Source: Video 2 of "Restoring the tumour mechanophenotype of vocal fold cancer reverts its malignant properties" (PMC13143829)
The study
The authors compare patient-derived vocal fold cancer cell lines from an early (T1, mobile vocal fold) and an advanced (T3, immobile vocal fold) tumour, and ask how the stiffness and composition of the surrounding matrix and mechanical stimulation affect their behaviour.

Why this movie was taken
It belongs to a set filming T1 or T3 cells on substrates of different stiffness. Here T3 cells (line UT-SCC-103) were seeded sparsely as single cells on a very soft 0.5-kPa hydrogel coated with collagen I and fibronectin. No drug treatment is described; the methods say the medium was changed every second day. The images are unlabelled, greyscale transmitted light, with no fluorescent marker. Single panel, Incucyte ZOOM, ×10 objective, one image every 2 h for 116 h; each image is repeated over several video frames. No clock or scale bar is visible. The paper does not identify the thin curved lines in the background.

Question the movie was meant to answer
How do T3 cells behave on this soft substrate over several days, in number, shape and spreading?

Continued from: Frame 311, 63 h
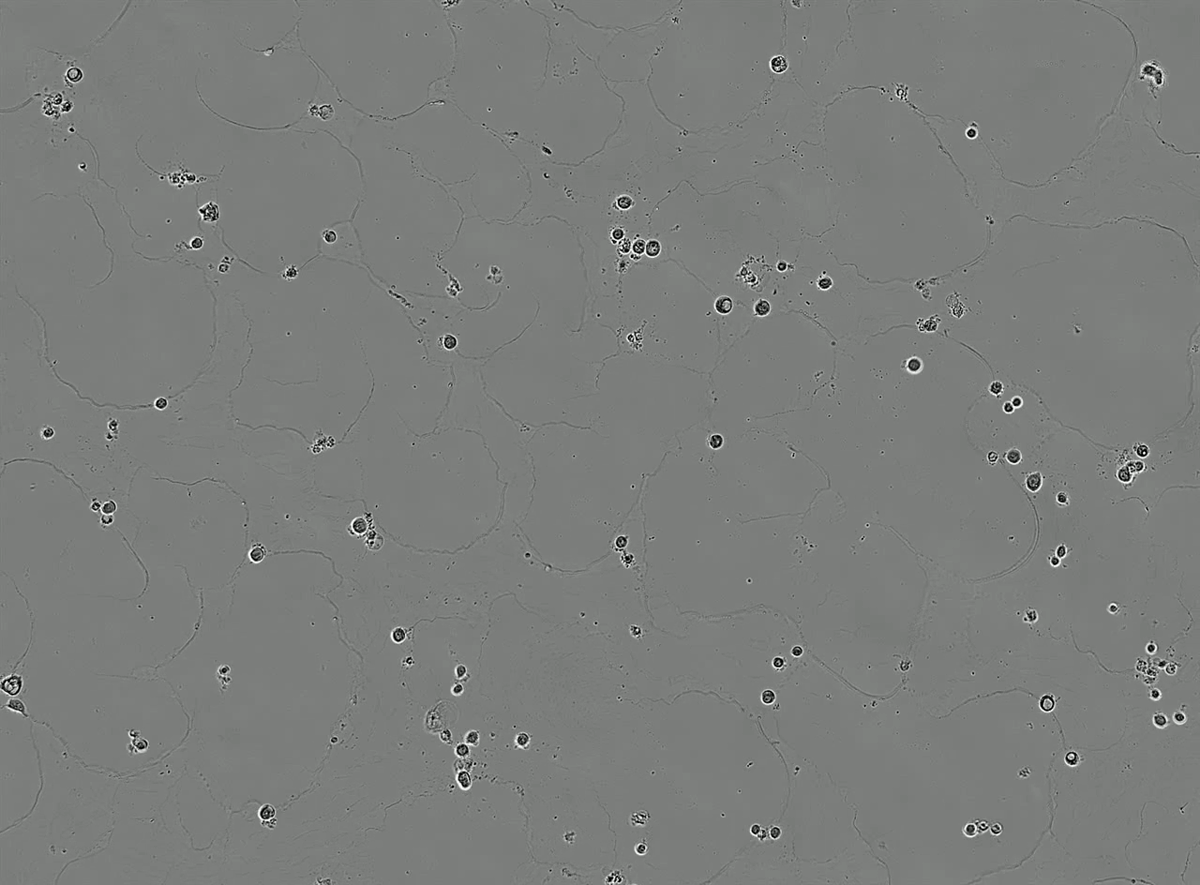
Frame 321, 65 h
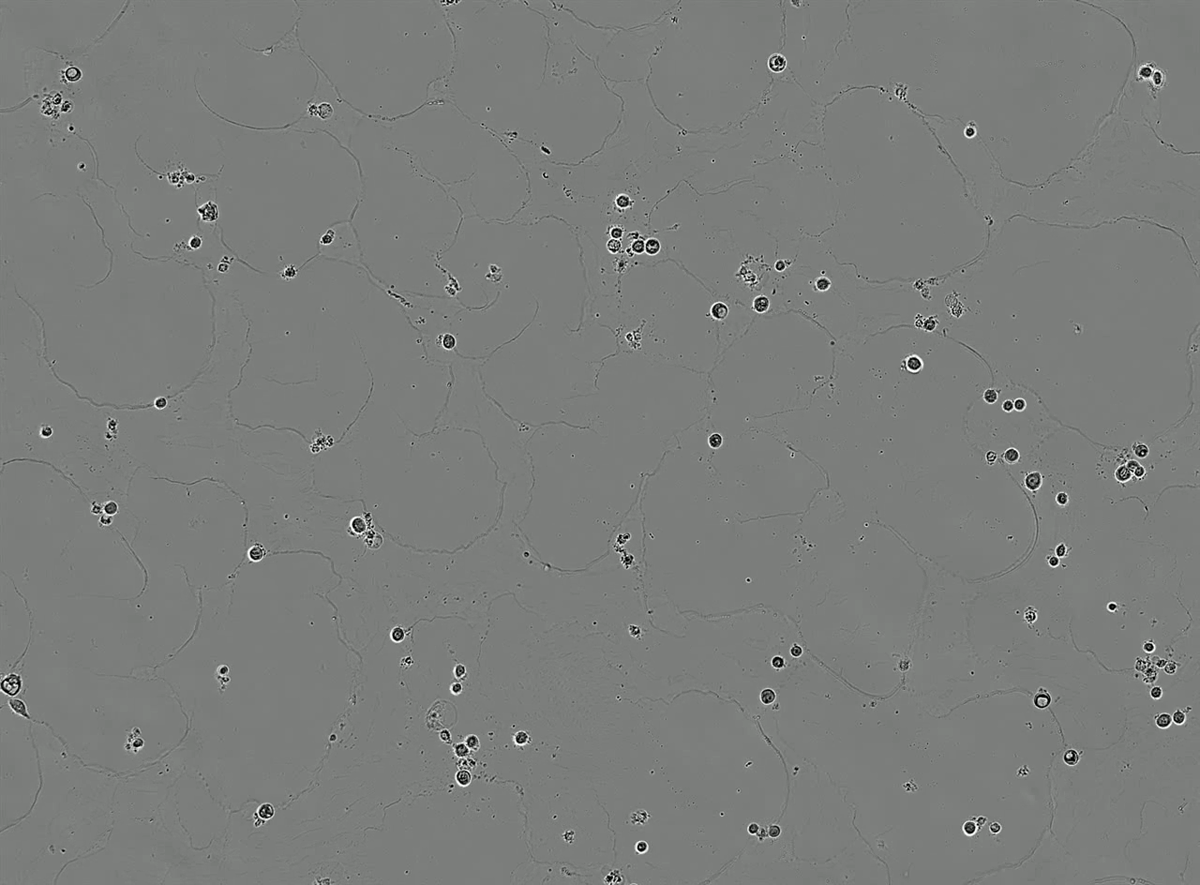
T3 cells in contact are rounding up and loosening rather than fusing or spreading, while cell loss continues elsewhere. The bent body near the upper right has resolved into two touching round cells. This weakens my suggestion that its deformation came before death and favours a cohesive, overlapping pair, although a late division could look similar. The two cells at the lower right have instead come into contact, and the small pair in the arc keeps turning while staying separate.

On the crease near the centre, the round cell beside older granules has become a cluster of fragments, a clear death. A small isolated cell at the right has become denser, possibly condensing as it dies.

In the group below centre, a granular, crumpled body has become a pale, taut sphere, probably by taking up water as a leaky remnant rather than by recovering. One round cell at the upper left has become oval, and the lower left-edge cell has lengthened slightly, so traction remains local.

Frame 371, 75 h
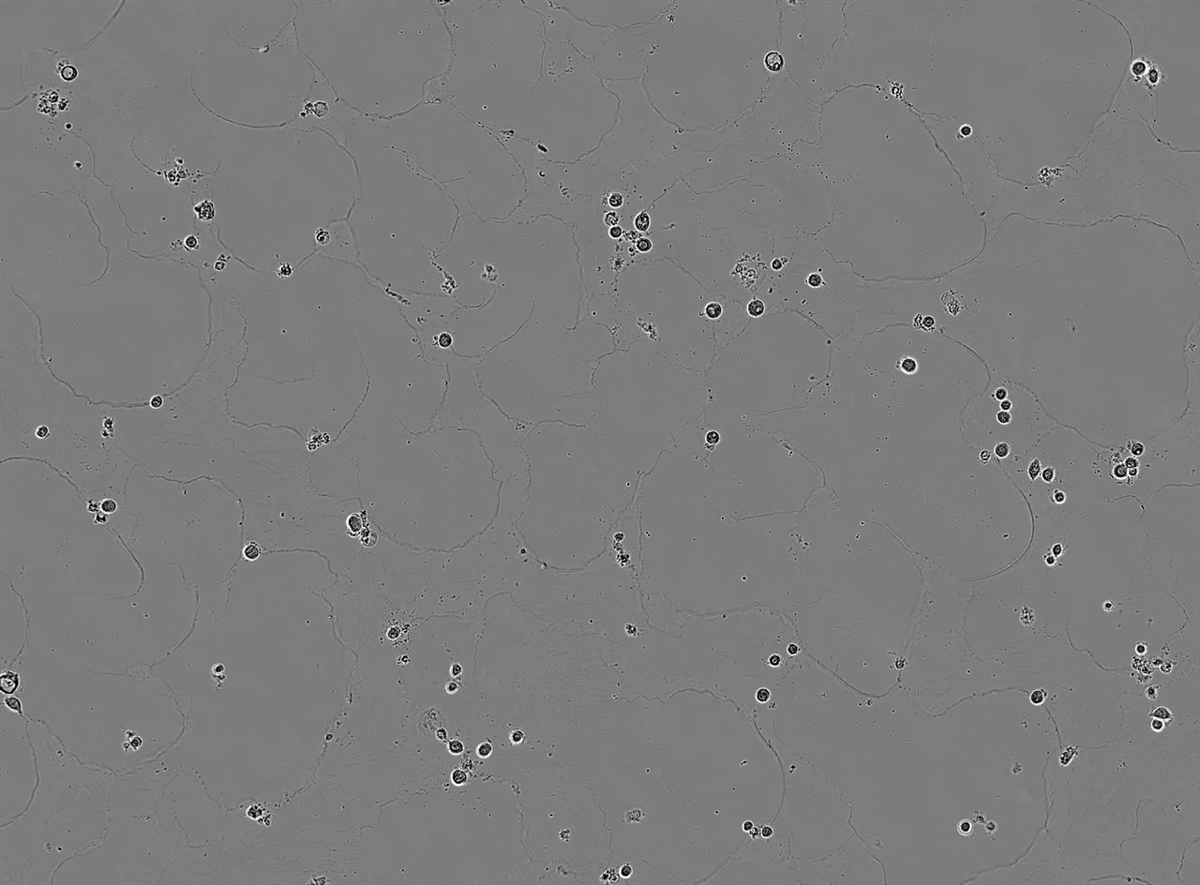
T3 cells can still divide on this gel: in the arc at the right, a lemon-shaped cell rounds up and enlarges slightly by 67 h, becomes two smaller touching cells by 69 h, and is still two at 75 h. One probable daughter becomes pointed by 73 h, suggesting renewed adhesion and traction after division, though only locally. The nearby small pair joins a third cell by 71 h and the row pivots together by 75 h, while the upper central group repacks; cell–cell cohesion probably holds better than grip on the gel.

The two vacuolated cells at the lower right take opposite paths. One loses its chamber by 71 h and remains a compact, intact cell, and the thin-walled sphere of the central group has likewise become a dense round cell with a small bright chamber. Vacuoles can therefore empty without killing their host, perhaps by expelling or resorbing fluid. The other lower-right cell collapses into granules. The pale sphere below centre also deflates into debris, supporting a leaky remnant. Two round cells at the lower left fragment by 69 h, and another at the right shrinks into a granular body, so death still offsets division.

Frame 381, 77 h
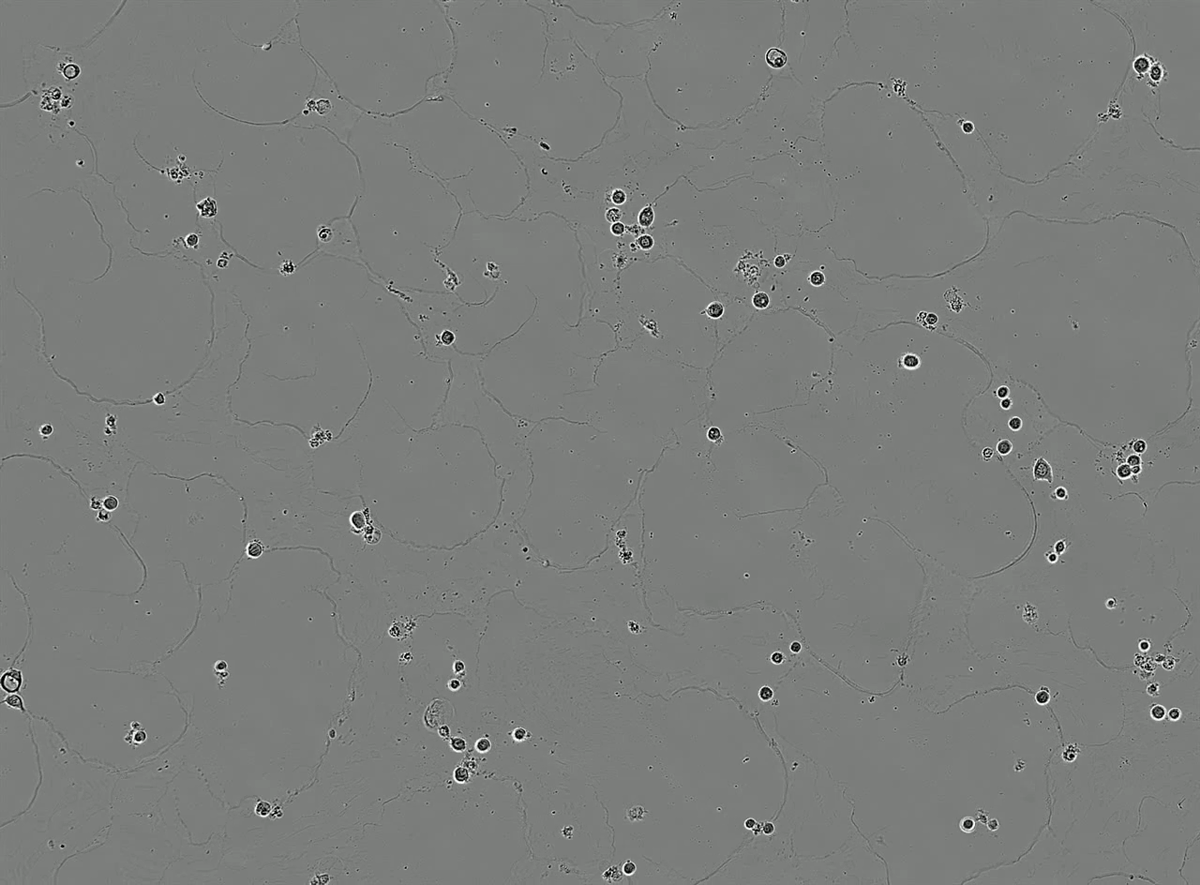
T3 cells that had apparently divided can become one body again and still spread. In the arc at the right, the pointed cell and its round partner are replaced by a single larger, angular cell with several short points. Cytokinesis may have failed, leaving one possibly binucleate cell; human dermal fibroblasts on a 1.6-kPa gel often fail at the final cut between daughters (PMC4571092), although whether these cancer cells do is unknown. Fusion, engulfment or one cell spreading beneath the other would also fit. Its corners suggest integrin-based traction, still exceptional on this gel.

Contacts stay loose nearby: the third cell leaves the small pair it had joined, while at the lower right an angular cell rounds up and parts slightly from its neighbour.

The collapsed remnant below centre has reinflated into a large pale sphere, so its deflation was not final; passive water uptake is more likely than recovery. Two knobbly bodies along the lower creases now show rounder cells beside granules, perhaps after blebbing subsided, while another cell lower left of centre becomes granular and is probably dying.

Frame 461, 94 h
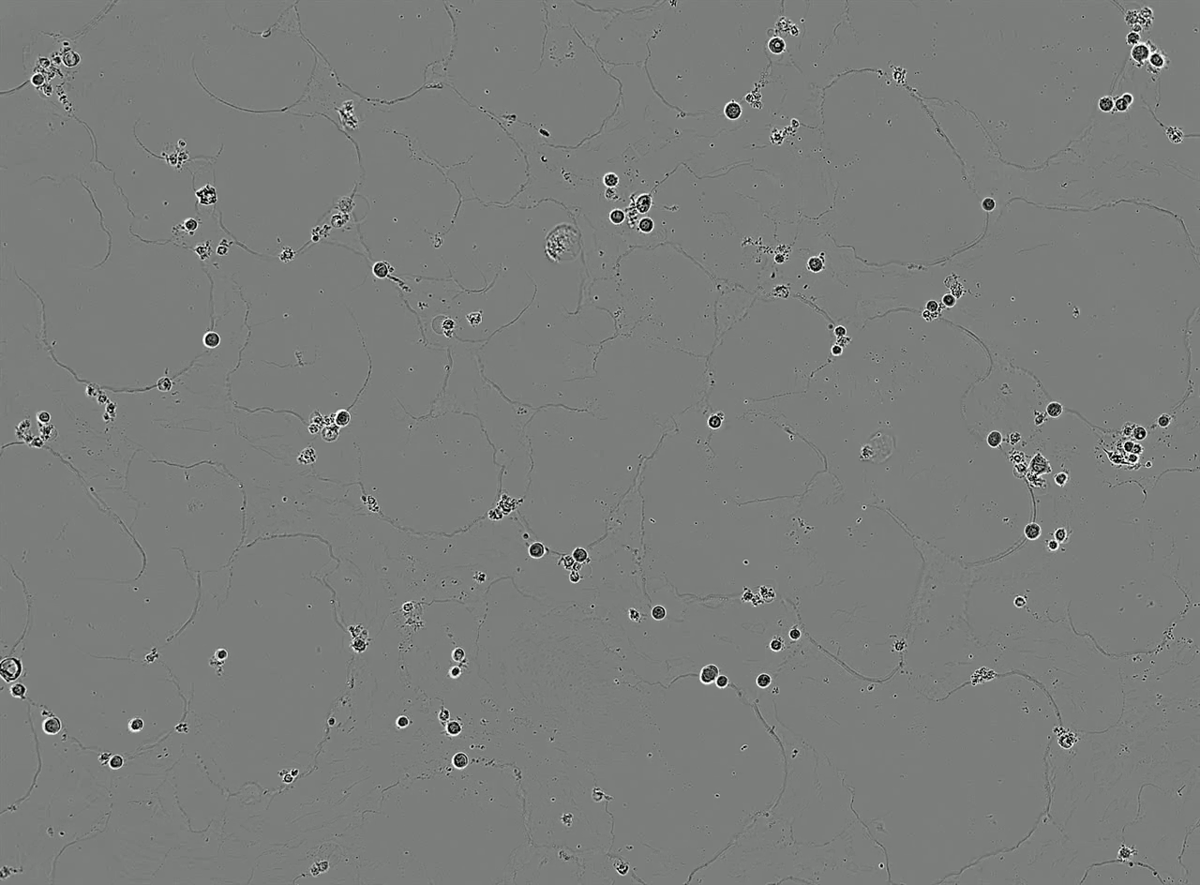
Weak anchorage now shows across the whole T3 population. Until 92 h most cells stay close to their places, then by 94 h nearly half of the rounded bodies are gone from their spots, against 3–10% per interval in the preceding 15 h, while the curved lines keep their pattern. The whole field also steps by about a cell diameter and stays offset, as if the plate had been handled, so the scatter is probably fluid flow, perhaps a medium change, sweeping loosely held cells rather than crawling. Nothing similar happened at 47–49 h, when only isolated bodies moved. New pairs and debris at 94 h are therefore not evidence of division or death.

Grip varies between cells. The lower two cells of the arc, together since 22 h, and much of the upper central group remain, whereas the small pair that had pivoted higher in the arc is swept away.

Before the sweep, the angular cell in the arc pulls in its points by 83–85 h and stays knobbly, so its traction was temporary. The long-anchored teardrop cell at the left edge also loses its point around 90–94 h. The touching pair at the lower right draws together by 83 h, and granular debris builds up there by 92 h, probably from deaths. The vacuolated cell at the top becomes compact by 83 h, again suggesting that chambers can empty without killing the cell.

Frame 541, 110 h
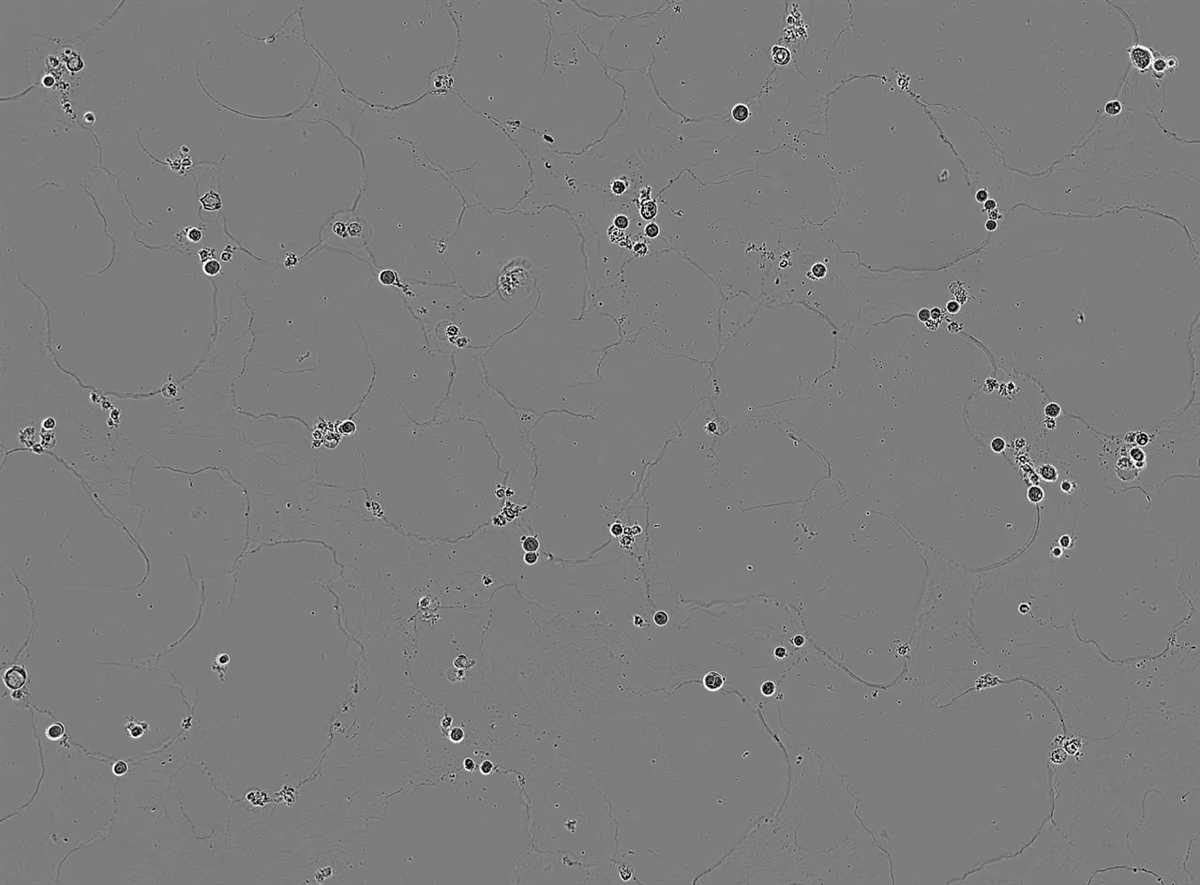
The surviving T3 cells gather along the creases while remaining round, so cohesion and substrate shape probably position them more than traction does. One round cell at the left shifts up its crease by 98 h to join a neighbour group, and another at the right moves gradually into a granular cluster. A pair shifts along its crease by 108 h and has apparently joined a single cell by 110 h, making a row of three. Weak crawling, or rolling in a trough, could produce this movement, which is slower than the sweep at 94 h.

Deaths continue: the lone cell on the central crease becomes knobbly by 100 h, then a dense remnant beside a pale balloon from 104 h, suggesting a leaky, swollen membrane. Cells at the lower left also turn granular.

Merged bodies differ in outcome. At the upper right, two touching cells become one larger body by 100 h and stay so, by fusion, engulfment or tight packing. Below centre, the single body formed from two cells at 63 h is two again by 106 h, either a late division or the old pair parting; a nearby cell was still in place then, so it cannot be the newcomer. At the lower centre, the smaller partner of a large round cell rolls away by 100 h and leaves the large cell unchanged, a reminder of how little holds some cells to the gel.

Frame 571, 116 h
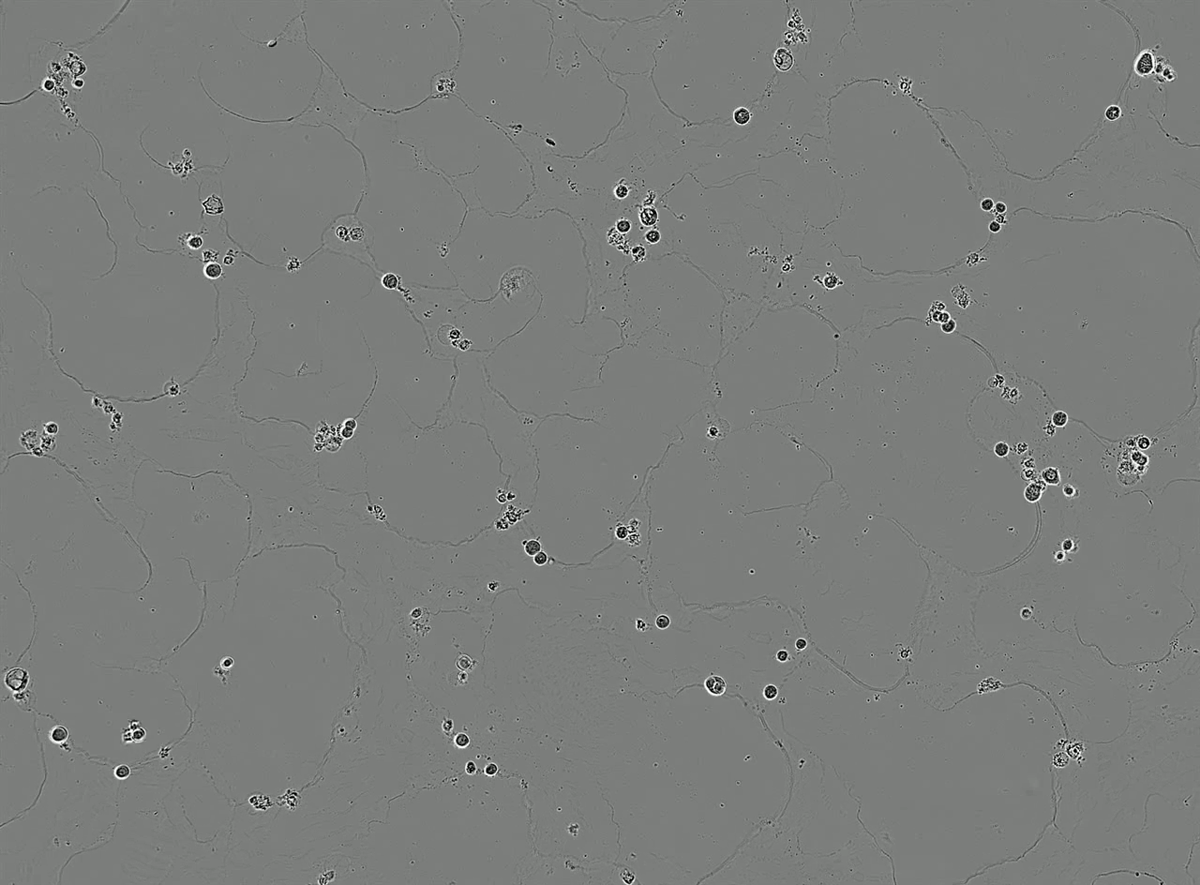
By the end, T3 cells are still probably dividing and regrouping, but as round bodies rather than spread ones. A round cell beside the large granular cluster left of centre becomes oval by 114 h and two small touching cells by 116 h, a probable late division.

Cohesion reshapes the groups on the right. The row of three bends into a compact triangle, supporting real contact, and below it a round cell joins a neighbouring pair by 114 h and the trio repacks by 116 h. Cell–cell adhesion probably holds them while their grip on the gel stays weak.

Loss continues: a round cell near the upper centre becomes knobbly by 114 h and compact by 116 h, probably dying. The large upper-right body, a merger of two cells at 100 h, turns angular, so some traction persists, although deformation before death could look similar.

Over 116 h, this soft gel permitted T3 attachment and probable division, but no general spreading and no net growth: rounded bodies fell from about 95 on the first day to about 70–75 now, and some of those are debris. Nothing in this movie alone isolates stiffness as the cause.

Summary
T3 cells grip a matrix through integrins and pull on it with actomyosin; on a yielding 0.5-kPa gel that pull probably builds little tension. At 0 h most cells were round and compact, with about a quarter spindle-shaped or angular. By 28 h that minority had shrunk, and from 49 h about nine in ten bodies were round. New points and corners were usually withdrawn within hours, as in the angular cell that formed at 77 h and had retracted by 85 h. One left-edge cell was an exception, holding a teardrop shape on its crease from about 28 h until about 90 h.

Probable divisions (22 h, 69 h, 116 h) occurred without stable spreading. Deaths ran alongside from 2 h, as cells blebbed, fragmented or swelled and collapsed, leaving debris beside survivors. Touching cells parted, pivoted, overlapped and regrouped, forming small clusters rather than a sheet. An abrupt scatter between 92 and 94 h, probably fluid flow, displaced nearly half the rounded bodies and exposed weak anchorage. By 116 h round cells and granular remains shared the creases.

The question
On this soft gel, T3 cells stay single or in small groups, become almost uniformly round, and do not expand. Rounded bodies numbered about 95 through most of the first day, 81 at 65 h, 77 just before the scatter and 71–76 from 108 h. Compact debris inflates the late figures, so intact cells fell further; pale vacuolated cells are undercounted.

The movie answers shape and spreading clearly: compare 0 h with 28, 49, 65 and 116 h. It answers number only partly, because cells overlap, may leave the field and were displaced at 94 h. Softness is a reasonable candidate cause: in the companion movie of T3 cells on a 50-kPa gel with the same coating, many cells are spread or angular on the first day and large multicellular clumps form later. T1 cells on 0.5 kPa also become mostly round, so the response is not special to T3. These are single movies, and gel surfaces differ, so replicates are needed.

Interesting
1. Vacuolated cells and thin-walled remnants swell, collapse and sometimes reinflate. One sphere doubled in area between 20 and 41 h before shrinking, while three cells apparently emptied their chambers and stayed intact (71 h, about 75 h, 83 h). This could reflect failing volume control, macropinocytic vacuoles or entosis. Swelling is clear, mechanism uncertain. Membrane dye, fluid-phase dextran and propidium iodide, with differently labelled cells mixed together, would separate these.

2. Touching cells often become one body. Some separate hours later (39 h), one perhaps after more than 40 h (63 to 106 h), and others stay single (51 h, 77 h). Human dermal fibroblasts on soft gels can fail the last step of cytokinesis and become binucleate (PMC4571092), but stacking, engulfment or fusion fit as well here. Confidence is low. Nuclear and membrane reporters, imaged every few minutes, would tell.

3. Cells and debris collect along creases, and the 94 h scatter spared some cells but not others. The curved lines also appear on 0.5-kPa gels in the T1 and Matrigel movies but not on the 50-kPa gel, which supports a substrate origin. Creases may trap cells passively or offer more ligand or local stiffness. The association is fairly clear, its cause is not. Stain the coating, map stiffness by atomic force microscopy, and apply controlled flow to smooth and grooved gels.

